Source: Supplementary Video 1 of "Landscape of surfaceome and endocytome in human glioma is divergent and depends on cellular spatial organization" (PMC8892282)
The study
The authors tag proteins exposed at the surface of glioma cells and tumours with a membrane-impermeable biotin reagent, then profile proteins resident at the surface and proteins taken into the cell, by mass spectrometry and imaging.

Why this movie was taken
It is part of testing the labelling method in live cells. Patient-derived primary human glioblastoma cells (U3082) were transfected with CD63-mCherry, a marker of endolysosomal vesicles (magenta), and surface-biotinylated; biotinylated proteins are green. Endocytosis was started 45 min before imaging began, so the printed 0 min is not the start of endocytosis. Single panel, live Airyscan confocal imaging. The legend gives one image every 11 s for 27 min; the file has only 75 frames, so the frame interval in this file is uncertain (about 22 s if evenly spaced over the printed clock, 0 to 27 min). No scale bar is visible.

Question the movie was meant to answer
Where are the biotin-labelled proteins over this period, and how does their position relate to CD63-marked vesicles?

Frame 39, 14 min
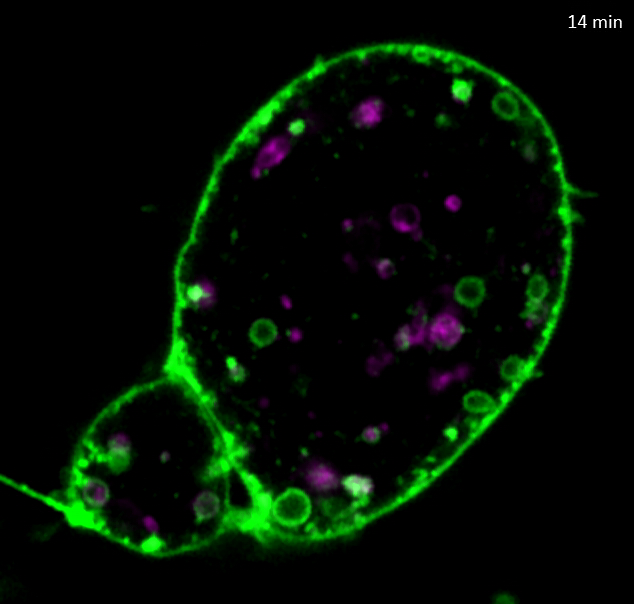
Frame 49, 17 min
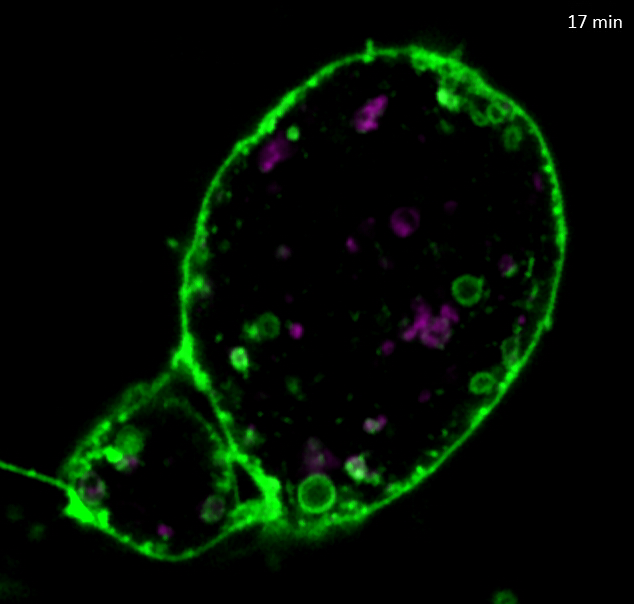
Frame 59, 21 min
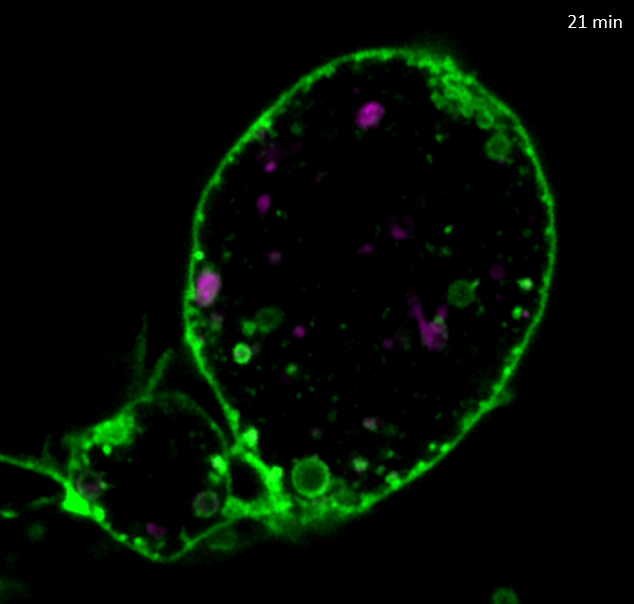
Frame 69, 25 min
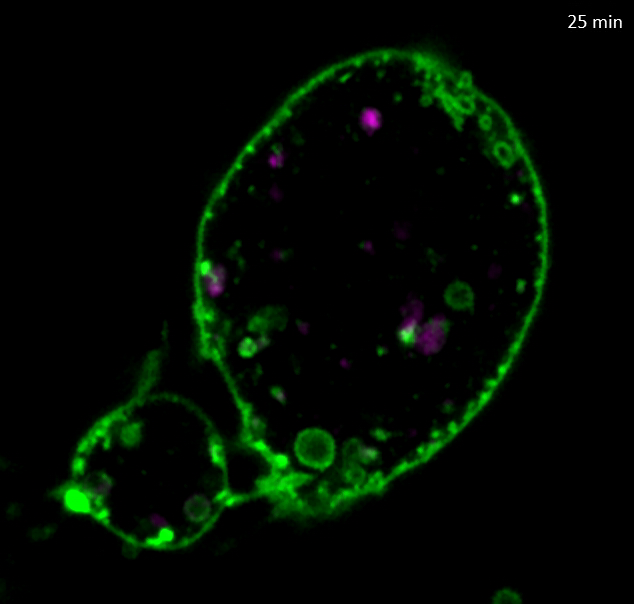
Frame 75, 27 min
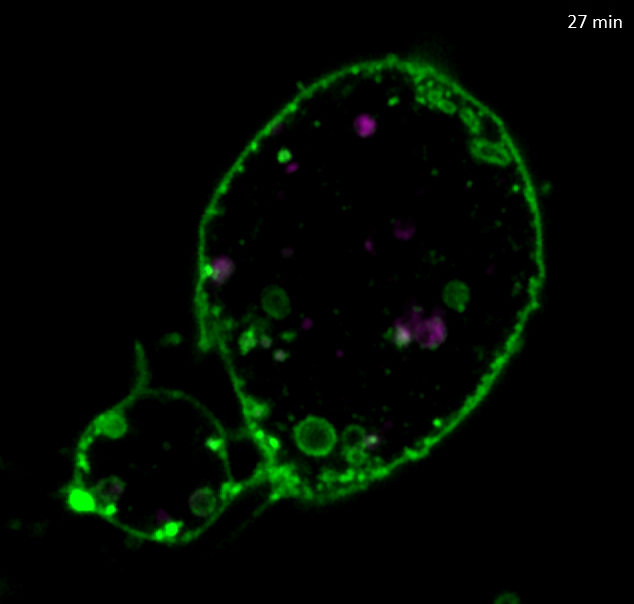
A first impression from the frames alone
One patch of cortex gathers CD63-poor biotin rings and folds and keeps them for over ten minutes. Seen: a thin border at frame 39 becomes a crowded mass of small biotin rings and short profiles by frames 53-59 and stays to frame 75, while adjacent border stays thin. The rings carry no evident CD63 and are not seen spreading inward. Known: ruffling and macropinocytosis can be local, but nascent macropinosomes usually leave the cortex. Inference: membrane is taken up or folded here faster than it leaves, through local ruffling, stalled endosome exit, or stored membrane as the cell outline shrinks. Biotin cannot separate closed endosomes from folds open to the medium.

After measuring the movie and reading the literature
Surface membrane piles up in one border patch
In the one large glioma cell filmed, whose outline slowly shrank in the imaged plane, rings and folds of surface-labelled membrane collected under one stretch of border, mostly lacked the late-endosome marker, and were still there about ten minutes later when filming ended.

What cannot be tested comes first: this is one cell, in one plane, filmed once. No z-stack, stripping of surface biotin, fluid dye or actin marker exists in these files, so the cause of what follows is open.

Biotin marks proteins that were on the cell surface at the start, so green structures inside the border are either taken-up membrane or folds of the surface. The first reader saw them collect under one stretch of border. The pixels bear this out. With each frame scaled to its own membrane brightness, the green share of the under-border zone rose from about 0.1 to 0.6-0.75 in one 40-degree stretch: 2 of 13 free sectors, side by side, while the others gained almost nothing or lost green. Onset is near frame 33-36, slightly earlier than stated. The crowd lasts from about frame 49 to the last frame, about ten minutes, but does not clearly keep growing after frame 65.

From about frame 53 the patch has the red/green ratio of plasma membrane, while red endosomes in the neighbour remain well above it. Earlier it is about twice as red as membrane, since one CD63-positive body and a few CD63 dots lie in it. Late red signal is near the floor, so weak CD63 could be missed.

Two findings narrow the claim. The patch is not unique: of two free-border sites that gathered CD63-poor rings, one kept them and the lower-right one cleared. And the large cell's section shrinks by 37% under heavy bleaching.

The best reading, at about 45%, is a lasting ruffling and folding site that packs away surface membrane, partly as macropinosome-like rings. Paired profiles along the border, haze outside it and a ring protruding beyond it favour folds; round rings that hold position favour slow exit. Against a simple shrinkage cause, contraction is steady from the start and does not change when the patch begins. A folded side of the cell entering the focal plane is a serious rival: deep objects change focus, although a debris ring shows no steady drift.

The second movie is a zoom on the same recording, so there are no repeats. The paper displays this region but describes only uptake into CD63 vesicles; its Fig. 1F is frame 1, before the patch forms, and names another cell line than the legend.

Membrane build-up at the edge after slow loss of spread area is known, as are several macropinosomes from one ruffle and delay by cortical actin. What is left as new is the ten-minute retention at one site in one glioma cell: modest, and worth a z-stack with biotin stripping and dextran.

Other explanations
1. A ruffled or folded side region coming into the plane as the cell rounds or focus changes, about 25%. For: one plane, 37% loss of section area, haze at the border, central ring goes from hollow to filled, a debris ring fluctuates in focus (171 to 314 px above half-scale threshold). Against: the debris ring shows no steady one-way drift; adjacent border stays sharp and thin; the first ring grows out of a cortical haze over several frames. Not excluded.
2. Stalled local macropinocytosis alone (closed rings, no role for shrinkage), about 20%. For: round hollow rings about 1-1.5 um that keep their place for minutes. Against: elongated double profiles along the border at 40-46 and a ring outside the outline look like folds; closure not shown.
3. Response to label or light as sole cause, about 5%. For: heavy bleaching, loss of filopodia and area. Against: local, not global. Methods do not say how biotin was made fluorescent in live cells.
4. Late endosomes whose CD63 has bleached, about 3% for most of the patch. Against: red objects next door still read well above it, with the limit that these were chosen for being red. One CD63 body does join the patch.
5. Display, saturation or splice artefact, under 1%. Patch saturation near 0% from frame 53; frame differences smooth.

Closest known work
NEAREST: PMC4490354 (opened): fibroblasts released slowly from stretch put membrane at the cell edge, while fast release makes small reservoirs resorbed in about 2 min. Same: membrane stored as area falls, edge site. Differs: imposed strain, fibroblasts, no endosome marker; in the passages read, no ring cluster lasting ten minutes. Left as new: one glioma cell, unprovoked, one border site holding CD63-poor rings and folds for about ten minutes.
PMC8355319 (opened): one ruffle area often gives several macropinosomes. Differs: rings detach and move independently.
PMC8590015 (opened): young macropinosomes are held by cortical actin and squeezed through gaps; first Phafin2 phase about 40 s; loss of Phafin2 leaves an actin coat. Same: a known delay at the cortex. Differs: shorter, or prolonged only by perturbation.
PMC13213987 (opened): tubular invaginations at bleb bases, some internalised. Differs: transient narrow tubules.
PMC4842985 (opened): cleavable surface biotin followed live in HeLa cells; passages read report vesicle uptake only.
PMC11542918, PMC8236918, PMC10898066: titles and openings only, not opened.

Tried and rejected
First whole-cell segmentation merged the two cells until about frame 61; its areas were dropped for an ellipse fitted away from the neighbour. Box-based red/green for the central and bottom rings was unstable because boxes missed or mixed objects and is not used. The border dent at the patch is only about 5 px against the ellipse and appears weakly elsewhere and earlier, so no infolding claim rests on it. Bleaching as the whole reason for missing CD63 was tested and judged unlikely, with the limits given. The claim of a single such border site was tested and rejected: the lower right also gathers rings. Steady growth to the end was checked and not supported after about frame 65. Five literature searches gave no direct match.

